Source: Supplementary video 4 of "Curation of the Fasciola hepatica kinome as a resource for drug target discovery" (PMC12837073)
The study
The authors catalogue the protein kinases of the parasitic liver fluke Fasciola hepatica and test small-molecule kinase inhibitors (25, 50 and 100 µM), with triclabendazole as reference drug and DMSO solvent as control, on immature and adult flukes kept in culture for three days.

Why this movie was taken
It is one of a set of example clips illustrating the motility scale used to judge worm viability every 24 h: 3 = normal, 2 = reduced, 1 = minimal, 0 = no movement even after mechanical stimulation with forceps. It shows an adult fluke; adults were collected from rat bile ducts 12–15 weeks after infection and cultured in RPMI-1640 with 5% chicken serum at 37 °C. Viability was assessed under a stereo microscope at 10× magnification. Single view, with no fluorescent marker described. The paper does not state which compound, dose or exposure time, if any, applies to this worm, or whether it is touched during the clip. Frame interval, duration and scale bar are not given.

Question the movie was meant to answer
How much, if at all, does this adult fluke move during the clip, and in which parts of the body?

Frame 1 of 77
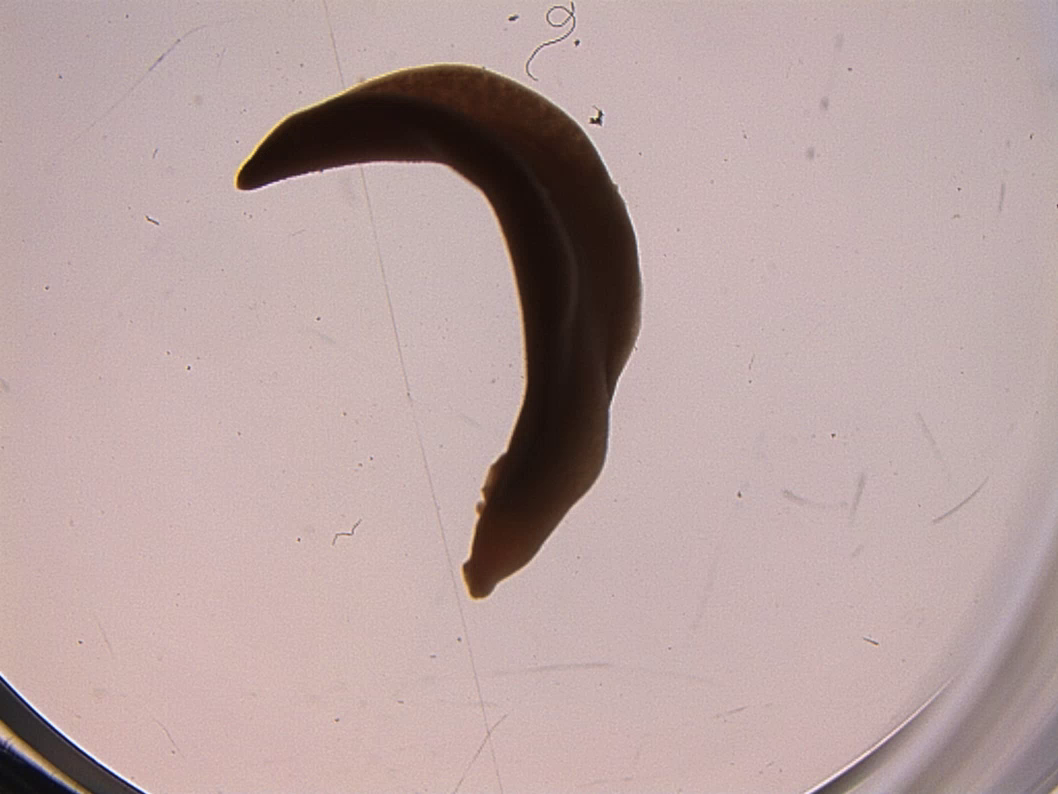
This is an adult liver fluke, a leaf-shaped flatworm that normally lives in the bile ducts. A syncytial tegument covers its body, and beneath it lie circular, longitudinal and diagonal muscles, with dorsoventral fibres crossing the solid parenchyma. Paired cerebral ganglia and longitudinal nerve cords coordinate these muscles. With no skeleton or fluid-filled cavity, the fluke works largely as a muscular hydrostat: circular contraction lengthens it and longitudinal contraction shortens it, while uneven contraction bends or curls it. Kinase signalling supports muscle, nerve and tegument function, so inhibitors could reduce movement directly or through general decline. The motility score reads that combined output without identifying the target.

At this moment the worm lies bent into a crescent, and its flat body appears partly rolled lengthwise, because a thick, dark band runs beside a thinner margin that passes more light. Its opacity probably reflects folded tissue plus vitelline glands and gut contents. The narrow end with a notched tip and small bumps on one side is probably the head cone, with the oral sucker at the tip; the opposite, smoothly tapered end would be the tail. The bend could be active muscle tone or a fixed, contracted posture. One frame cannot separate these, or show whether the worm is alive.

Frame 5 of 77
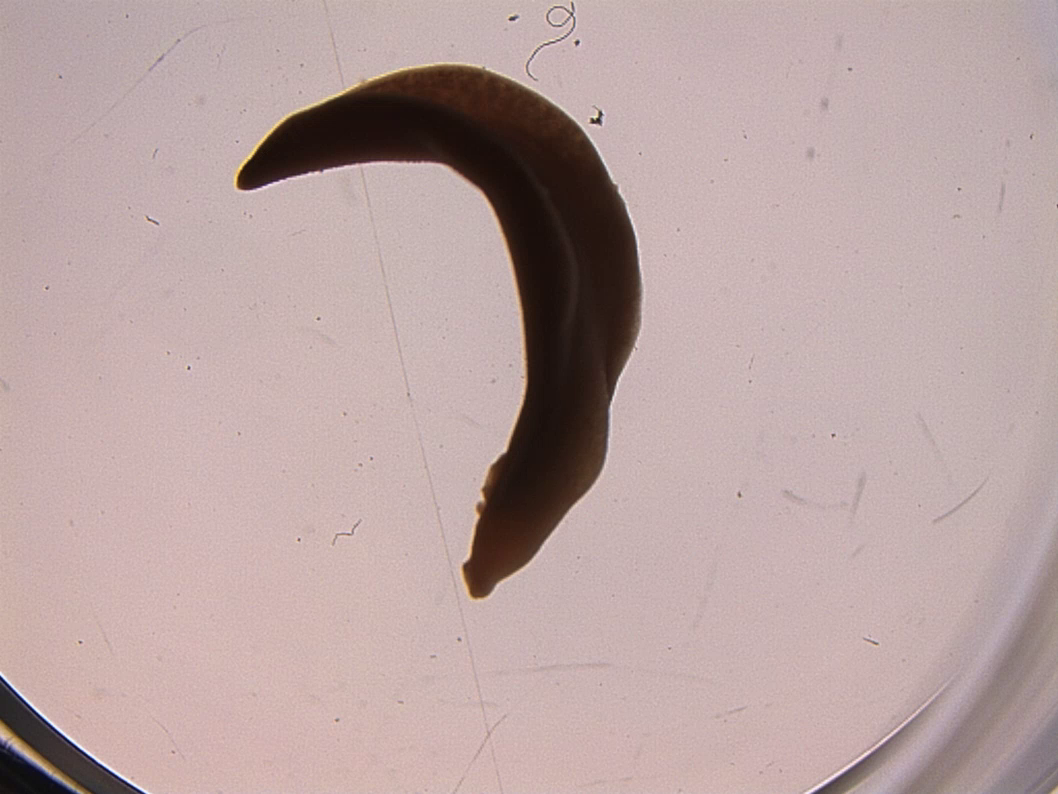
The fluke produces no visible movement over these five frames. The presumed head cone, the tapered tail, the rolled margins and the crescent bend all hold the same outline, so no wave of circular or longitudinal contraction has crossed any part of the body.

This stillness shows only that muscle force and tissue stiffness are balanced for now. A living fluke holding steady tone or pausing between contractions would look the same as one whose muscles are paralysed, locked in contracture or dead. In an active adult the head cone would probably show movement first, because it is muscular, lies near the cerebral ganglia and carries the suckers, yet its notched tip stays fixed here. With the frame interval unknown, the pause may be very brief, and no forceps have touched the worm, so its response to stimulation, which a score of 0 depends on, remains untested.

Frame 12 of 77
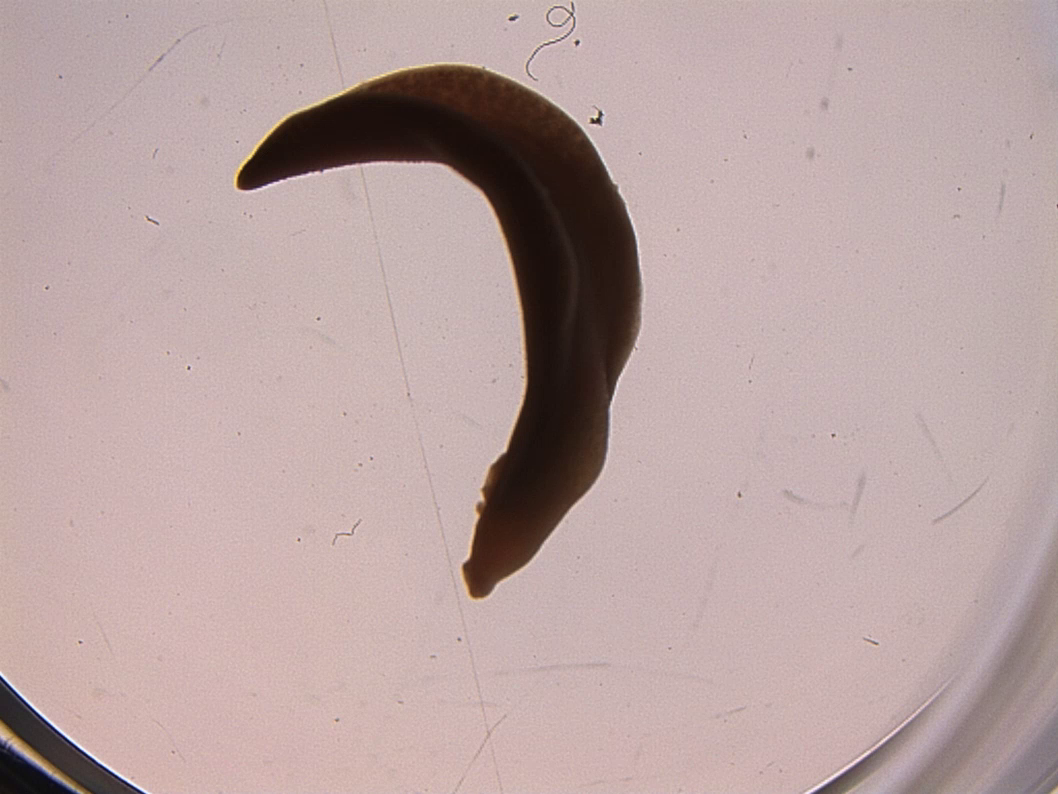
The fluke still does not move: from the head cone through the rolled mid-body to the tail, every margin keeps the position it held at frame 5. No local twitch, tip probing or slow change in the crescent bend shows above image noise, so its muscles have produced no visible net shortening, lengthening or curling over twelve frames.

The longer hold slightly weakens the idea of a worm between vigorous contractions, since healthy adult flukes in culture usually keep extending and retracting the forebody. It fits reduced, minimal or absent motility better, but without a known frame interval it cannot choose among them. Sustained muscle tone, failed neuromuscular drive, contracture and death all remain possible. Gut or sucker activity inside this opaque body could also go unseen, and the worm has still not been touched.

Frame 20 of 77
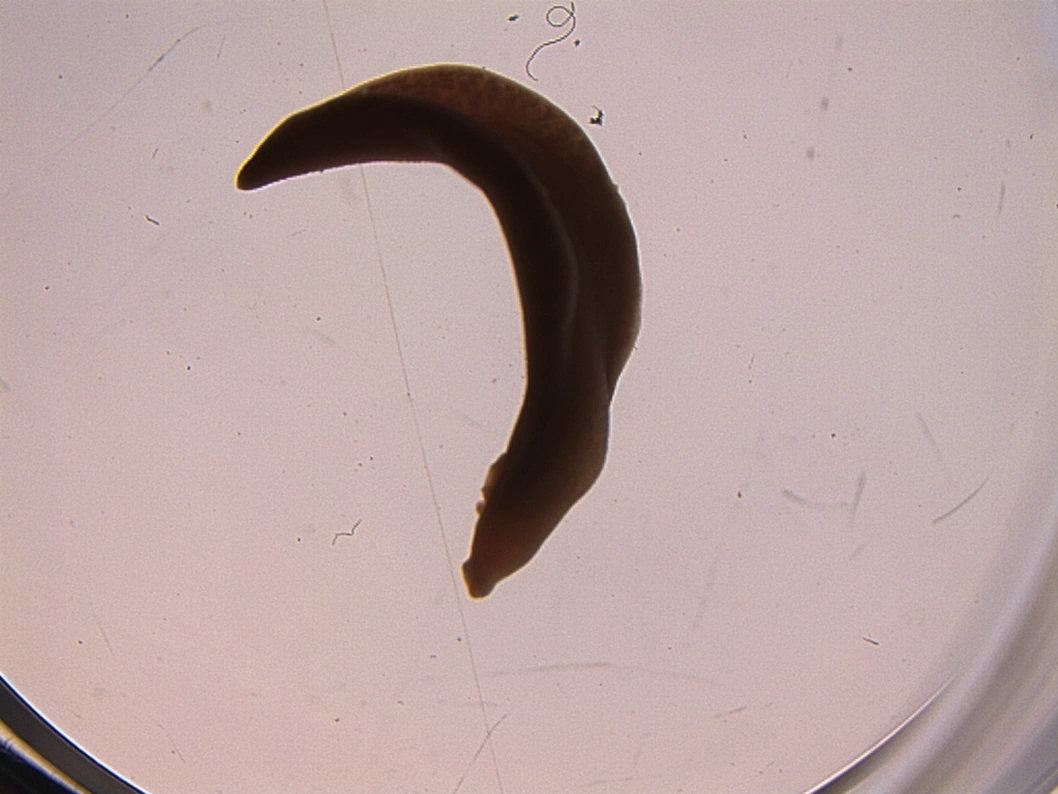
The fluke shows no muscular movement through frame 20. Its presumed head cone, the bumps beside it, the rolled mid-body and the tail all keep their positions, apart from a very slow broadening just behind the head cone of under half a percent of the width there. The body wall muscles are therefore producing no visible contraction, and there is no sign of the clear relaxation that might be expected if the crescent were a brief contraction now ending. A creep this slow and smooth looks more like soft tissue settling than like muscle at work.

Some particles are fixed to the dish, but loose ones near the tail end drift slowly and steadily, and one has slid past the margin of the tail half. The medium is thus still gently moving while the worm is not, so this drift is probably leftover current rather than stirring by the fluke. No gut contents can be seen leaving the oral end, which is weak evidence because flukes empty their gut only intermittently. The hold adds some support for low or absent spontaneous motility, but it still cannot separate a quiet living worm from a paralysed or dead one, because no forceps have tested whether its nerves and muscles can respond.

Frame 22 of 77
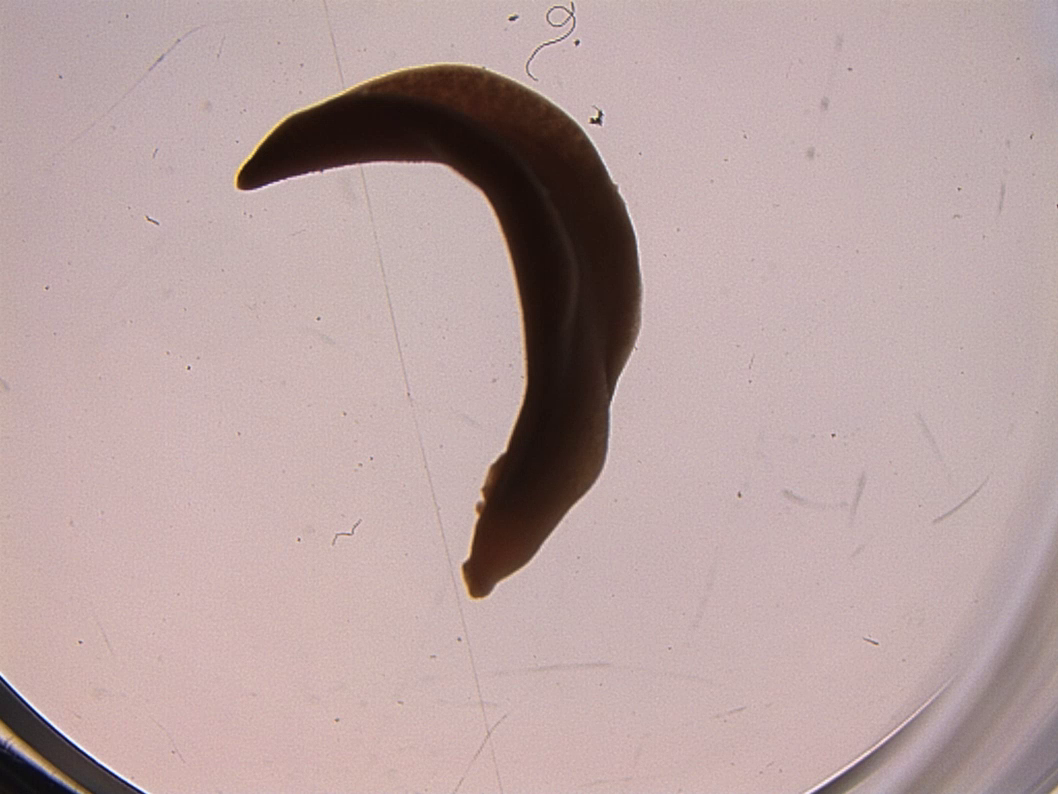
The fluke stays motionless from frame 20 to frame 22. The presumed head cone, the fold along the mid-body and the tail all keep their positions, so the body wall muscles have neither shortened, extended nor twisted any region. The faint overall brightness change also affects the empty medium, so it is not a sign of the tegument or gut contents changing.

Two more frames add little to the earlier evidence for low or absent spontaneous movement. The crescent could still be held by living muscle at steady tone, by contracture or by passive tissue stiffness, and nothing has yet touched the worm to tell these apart.

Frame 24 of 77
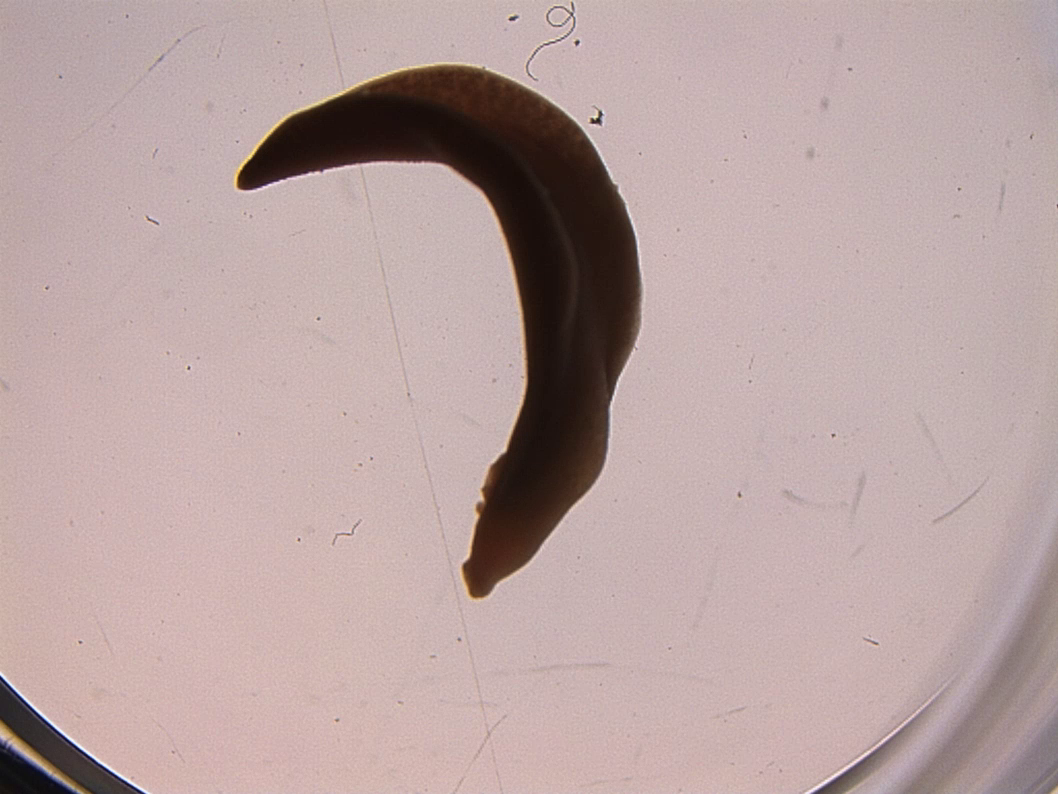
The fluke does not move between frames 22 and 24. The presumed head cone, the bumps beside it, the mid-body fold and the tail all keep their positions, so neither the body wall muscles nor the sucker-bearing front end has produced a visible contraction. The clearest motion is a loose particle drifting in the medium near the tail end. The worm does not shift as it drifts, so it reports a gentle current and not muscle activity.

The unbroken hold is consistent with little or no spontaneous motility so far, but two frames barely strengthen that reading. Steady muscle tone, paralysis, contracture and death all remain possible, and the worm's response to touch is still untested.

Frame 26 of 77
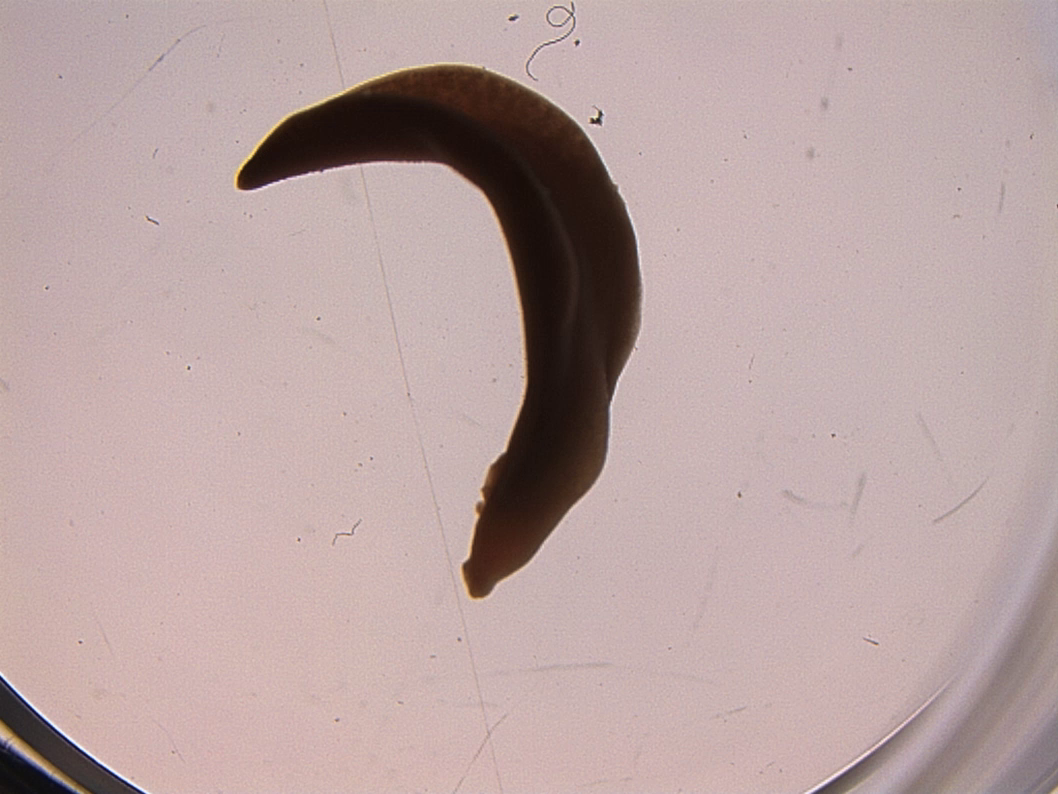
The fluke stays still from frame 24 to frame 26. Its presumed head cone, the bumps beside it, the inner curve of the crescent and the tail tip all keep their positions, so the body wall muscles have produced no visible shortening, extension or change of bend. The tail tip and concave margin, where even a slight curl or relaxation would show against the clear medium, hold steady too.

About a third of the clip has now passed without spontaneous movement in any visible region. That fits minimal or absent motility better than normal motility, although the clip's real duration is unknown. It does not reveal whether living muscle tone, paralysis, contracture or death holds the crescent, because nothing has yet touched the worm to test its response.

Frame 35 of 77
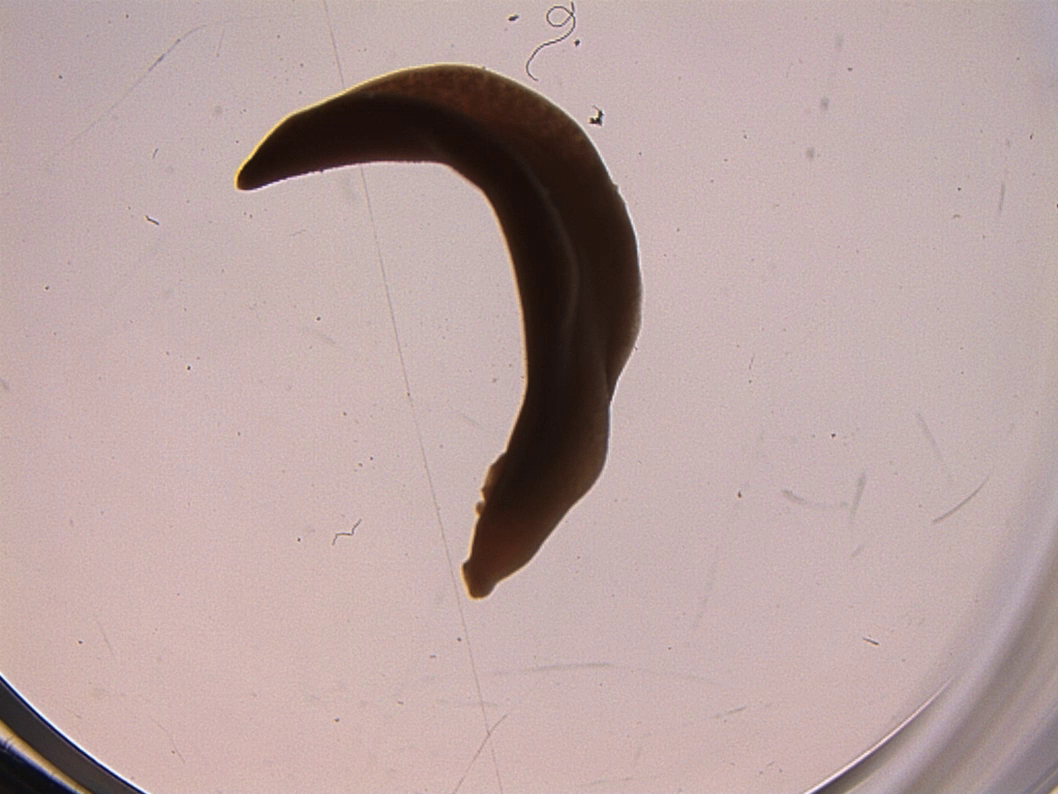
The fluke makes no visible movement from frame 26 to frame 35. The notched tip of the presumed head cone neither probes nor withdraws, and the tail, the fold and both margins keep their places throughout, so no brief contraction has come and gone between the two ends of this interval. The small bumps behind the tip also hold their shape. If they include the ventral sucker or genital opening seen edge-on, which is only a guess at this resolution, those muscular structures are quiet too.

Nearly half the clip has passed without spontaneous movement, which argues further against normal motility. The crescent does not sag or open either, so whatever holds it, whether living tone, contracture or passive stiffness, is stable on this timescale. A score of 1 would need at least a slight movement, and a score of 0 a failed response to forceps; neither has been seen.

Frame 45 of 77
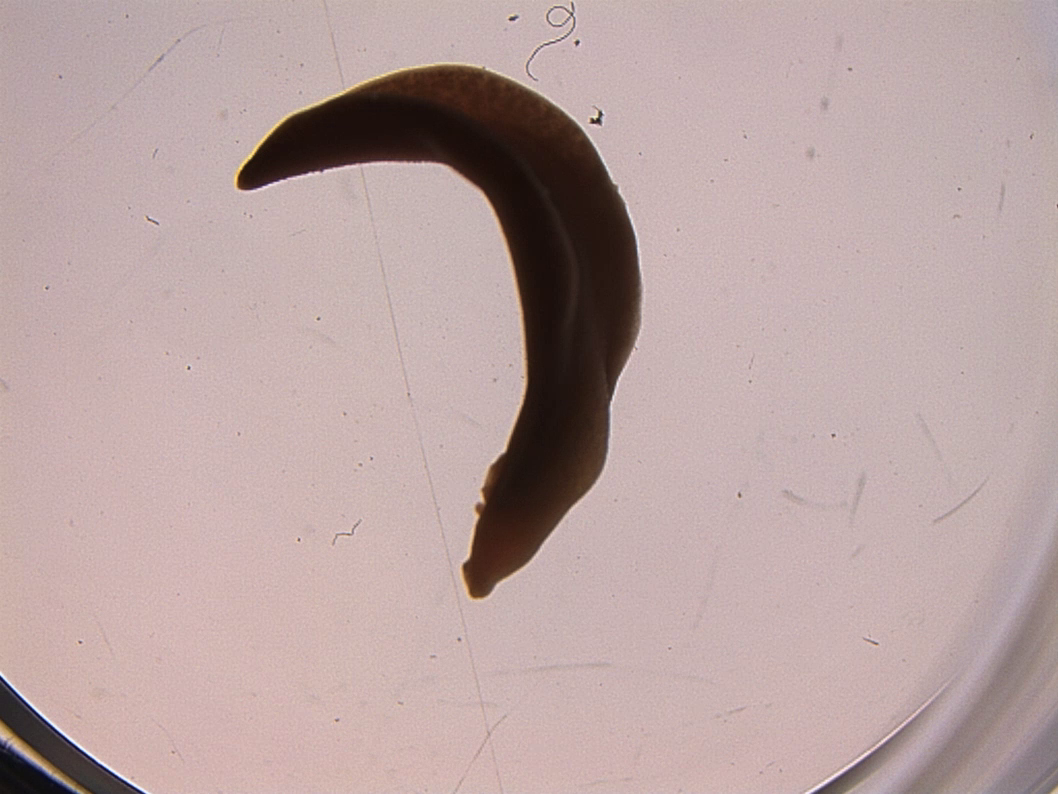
The fluke still produces no muscular movement from frame 35 to frame 45. The presumed head cone, the mid-body fold and the tail keep the same outline throughout, with no twitch or bend. The smallest, round bump beside the head cone begins to shift very slightly outward. It moves by a small fraction of its own size and without any jerk, so a soft bleb, a protruding organ or attached debris sagging is likelier than a contraction.

More than half the clip has now passed without visible spontaneous muscle activity, which fits minimal or absent motility. The rolled margins also stay rolled, but this posture is a poor guide to muscle state. Sustained contraction or stiffened tissue could hold it, and so could a limp worm that settled in a folded position. Whether its neuromuscular system can still respond remains unknown, because no forceps have touched it.

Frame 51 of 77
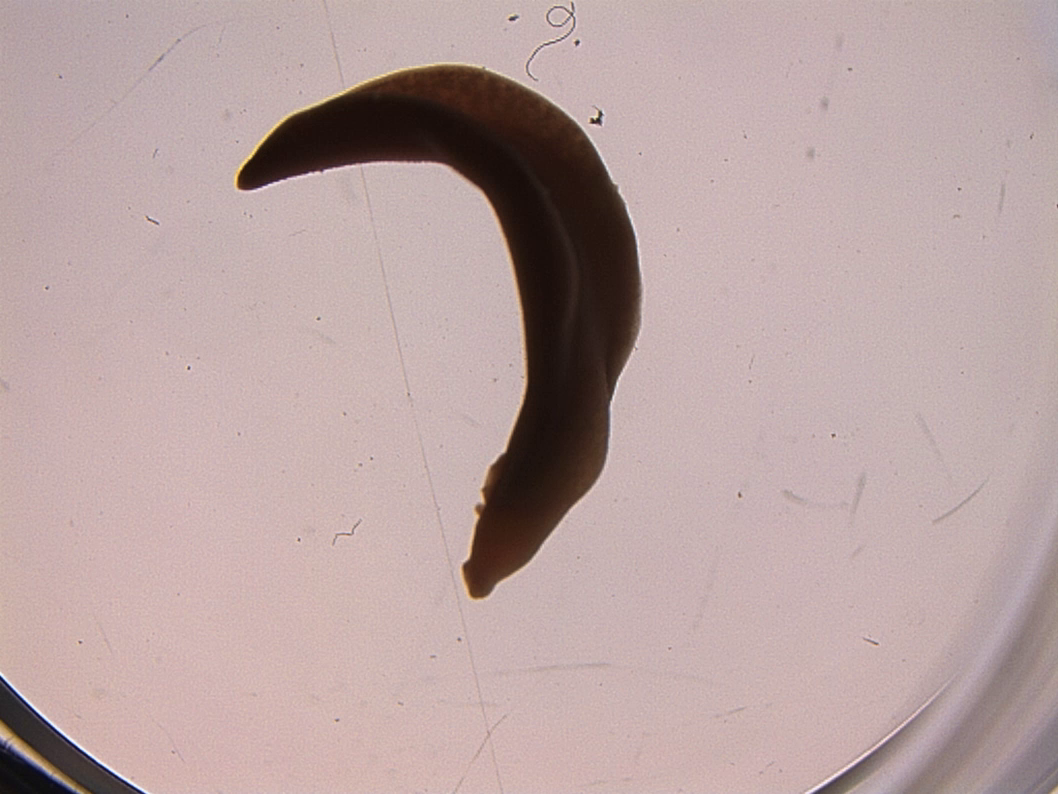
The fluke shows no contraction from frame 45 to frame 51. The presumed head cone, the mid-body fold and the tail hold their outline in every frame of the interval, so the body wall muscles have produced neither a brief twitch nor a change in length or bend. The one local change on the worm is at the small round bump, which slides by under a tenth of its height toward the head tip. The body wall around it does not move with it, so this is probably a passive sag of soft or loosely attached material and not a sucker or genital muscle at work.

About two-thirds of the clip has now passed without visible spontaneous movement of the body, which continues to fit minimal or absent motility. The interval adds no clue to the cause: steady tone in a living worm, paralysis, contracture and death would all look like this. Nothing has touched the worm yet, so whether its nerves and muscles can still respond remains unknown.

